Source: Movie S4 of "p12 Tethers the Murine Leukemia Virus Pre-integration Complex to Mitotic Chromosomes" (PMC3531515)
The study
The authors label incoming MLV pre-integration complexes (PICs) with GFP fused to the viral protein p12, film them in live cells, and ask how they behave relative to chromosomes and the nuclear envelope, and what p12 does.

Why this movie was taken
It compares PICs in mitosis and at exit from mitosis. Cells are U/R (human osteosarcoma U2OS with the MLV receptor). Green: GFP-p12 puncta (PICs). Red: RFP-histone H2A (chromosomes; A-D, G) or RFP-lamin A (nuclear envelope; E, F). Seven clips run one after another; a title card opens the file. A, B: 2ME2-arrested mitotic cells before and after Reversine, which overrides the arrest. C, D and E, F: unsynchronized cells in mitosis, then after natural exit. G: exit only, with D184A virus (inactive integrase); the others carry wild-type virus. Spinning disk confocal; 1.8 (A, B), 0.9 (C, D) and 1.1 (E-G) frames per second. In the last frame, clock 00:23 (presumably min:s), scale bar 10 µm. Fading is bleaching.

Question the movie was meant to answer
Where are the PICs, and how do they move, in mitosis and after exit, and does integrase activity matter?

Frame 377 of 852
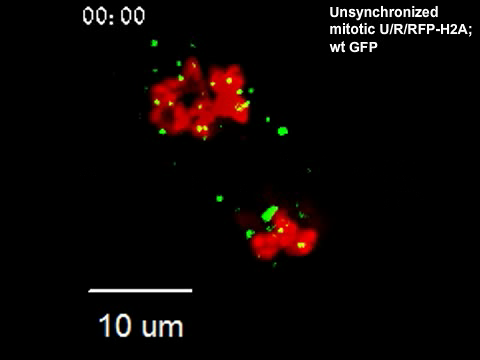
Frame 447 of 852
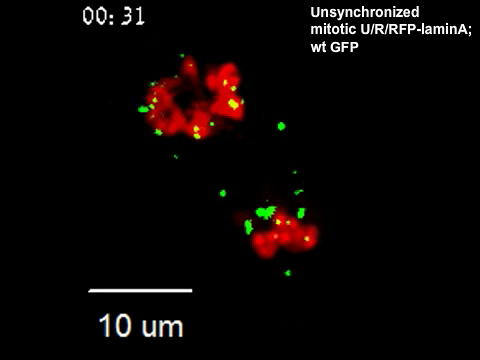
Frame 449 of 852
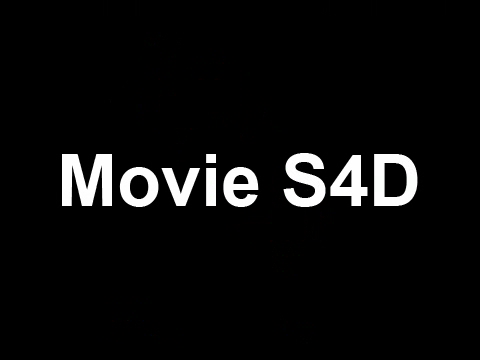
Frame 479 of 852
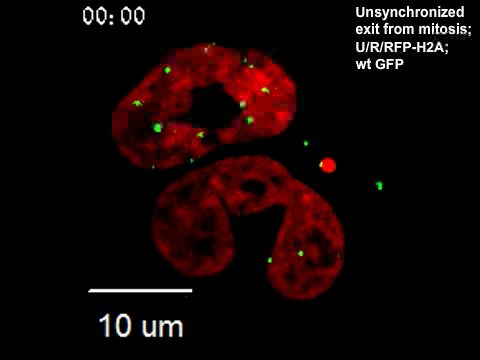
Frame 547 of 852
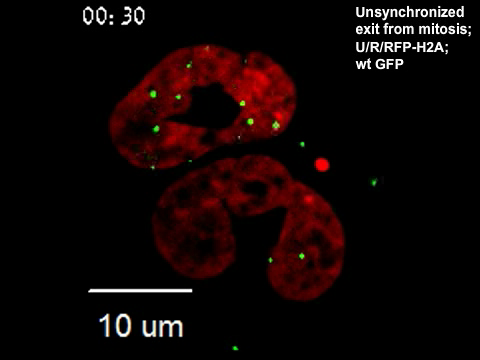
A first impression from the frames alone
Clips C and D may also be the same pair, with unequal virus loading kept through exit. Seen: scale and layout match. In C a larger chromatin mass with a central hole lies above a smaller mass, and in D a ring nucleus with a central hole lies above a horseshoe nucleus at similar field positions. In both clips the upper body carries about ten or more complexes and the lower one only a few on chromatin. Inference: if they are the same cells, the two masses in C are probably late anaphase or telophase sisters, contrary to my earlier doubt. The unequal loading would then have been set before envelope closure and inherited. The bright off-chromatin groups beside the lower mass in C have no clear match in D, so such complexes may have been left outside the nucleus, unless they are out of plane.

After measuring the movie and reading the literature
Unequal virus sharing between two nuclei not shown
Two clips show the same cells about four hours apart, as the paper says, but the lower chromosome mass was partly out of focus in mitosis and carried a similar density of virus, so this one pair does not show that the imbalance seen later was inherited.

What cannot be tested comes first: there is no z-stack and nothing between the two clips, so total virus per nucleus is unknown. All of this concerns one pair of bodies.

The first reader proposed that clips C and D show the same cells and that an unequal share of virus, set in mitosis, was inherited. The first half is printed in the paper: the Fig. 4 legend says the same cells were imaged, about 4 h apart. That the bodies are sisters is an inference; in the D184A clips two masses are followed by four bodies.

The second half is not supported. In C the upper mass carries three times as many complexes on bright chromatin (16.1 versus 5.4 per frame; P = 0.027 against equal halves), but it also shows two and a half times the area (46.3 versus 18.8 um2). Density is 0.35 versus 0.29 per um2, and the split fits sharing by area (P = 0.81).

The lower mass is edged by dim chromatin, as if it left the focal plane. The tilt is inferred. The groups that looked off-chromatin lie mostly on this dim material. In a mask built only from green-free samples, 72% of detections fall on dim red covering 30% of the ring, against 8% on 6% around the upper mass. A stricter mask gives 54% on 20%, against 4% on 4%. So some detections, 28-46%, remain off detectable chromatin, and overlap in one plane does not prove docking.

With dim chromatin included, puncta density stays similar (0.23-0.32 versus 0.28-0.34 per um2). Summed GFP is equal at low red thresholds but half in the bright core alone, and GFP per area is higher in the lower mass throughout. If anything, C does not show a poorly loaded lower body.

Clip D does show an imbalance in its section: 12.7 versus 2.5 complexes per frame, or 7.8 versus 2.2 at the strictest threshold. The upper nucleus has many moving complexes, the lower two or three stationary ones. With one plane, P is 0.01-0.07. Chance, plane, loss and uneven release all remain possible.

The D184A cells show near-even density in the two main bodies at both times, but two small bodies hold fewer, in a poorly compressed clip.

Figs 2, 4, 5, S1 and S2 were viewed; only Fig. 4 shows this experiment, and it does not plot sharing between nuclei. Searches returned no count of incoming MLV complexes per sister nucleus; random partitioning of KSHV clusters is the nearest idea. The finding is therefore a fact from the legend plus mainly a focal-plane effect, with a weak leftover in D.

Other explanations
1. Unequal loading set in mitosis and inherited (first reader). For: more puncta in the upper body in both clips, P = 0.027 against equal halves in C. Against: similar density, and summed green equal once dim chromatin is included; not seen in the two main D184A bodies. Needs z-stacks, which do not exist here. Likelihood 0.15.
2. The bright groups by the lower mass were off chromatin and stayed outside the nucleus. For: 28-46% of detections are off detectable chromatin, and D shows no clear match. Against: most lie on dim chromatin, 2.4-2.7 times more than the area predicts. Being under the same pixels is not proof of docking, as their depth is unknown. Likelihood 0.2 for some of them.
3. The D imbalance is sampling (plane, chance). For: one section, P only 0.01-0.07. Against: both nuclei are cut widely, and mobile puncta should enter the plane in 30 s but almost none do in the lower nucleus. Likelihood about 0.5.
4. The D imbalance is biological but arose after C. For: moving puncta in 1 of the 2 nuclei only. Against: one pair, no intermediate frames. Likelihood about 0.35.
5. Different fields. Excluded by the Fig. 4 legend.

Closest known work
Nearest: PMC3531515 (source; opened, keyword passages and figures): the same cells, docking in mitosis and release at exit; no count per sister nucleus found. What is left as new is only an unremarked imbalance in one section of clip D.
PMC4650138 (opened, keyword passages): MLV cores docking to mitotic chromosomes in live cells; no comparison of sister nuclei in the passages found.
PMC6021111 (opened, keyword passages): about 45 tethered complexes per mitotic cell and release after exit; no sharing between daughters in the passages found.
PMC8402831 (opened, keyword passages): KSHV plasmid clusters partition randomly and may go to one daughter, EBV quasi-faithfully; same kind of question, but replicating episomes.
PMC12125541 (opened, keyword passages): timing of foamy virus Gag capture on mitotic chromatin; no sister comparison found.

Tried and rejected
The first dim-chromatin mask used red under green dots and could include colour bleed; rebuilt from green-free samples, the share fell from 79% to 72%, or 54% with a stricter mask, and the conclusion held. First masks left gaps in the dim lobes of D; refilled, the result held. Three green thresholds gave the same ranking. Chromatin saturation: about 1% of pixels at or above 250. Title-card and fade frames were excluded. The scale bar in S2C was picked up as an object and ignored. The low counts in the two small S4G bodies are reported but not used, because of compression.

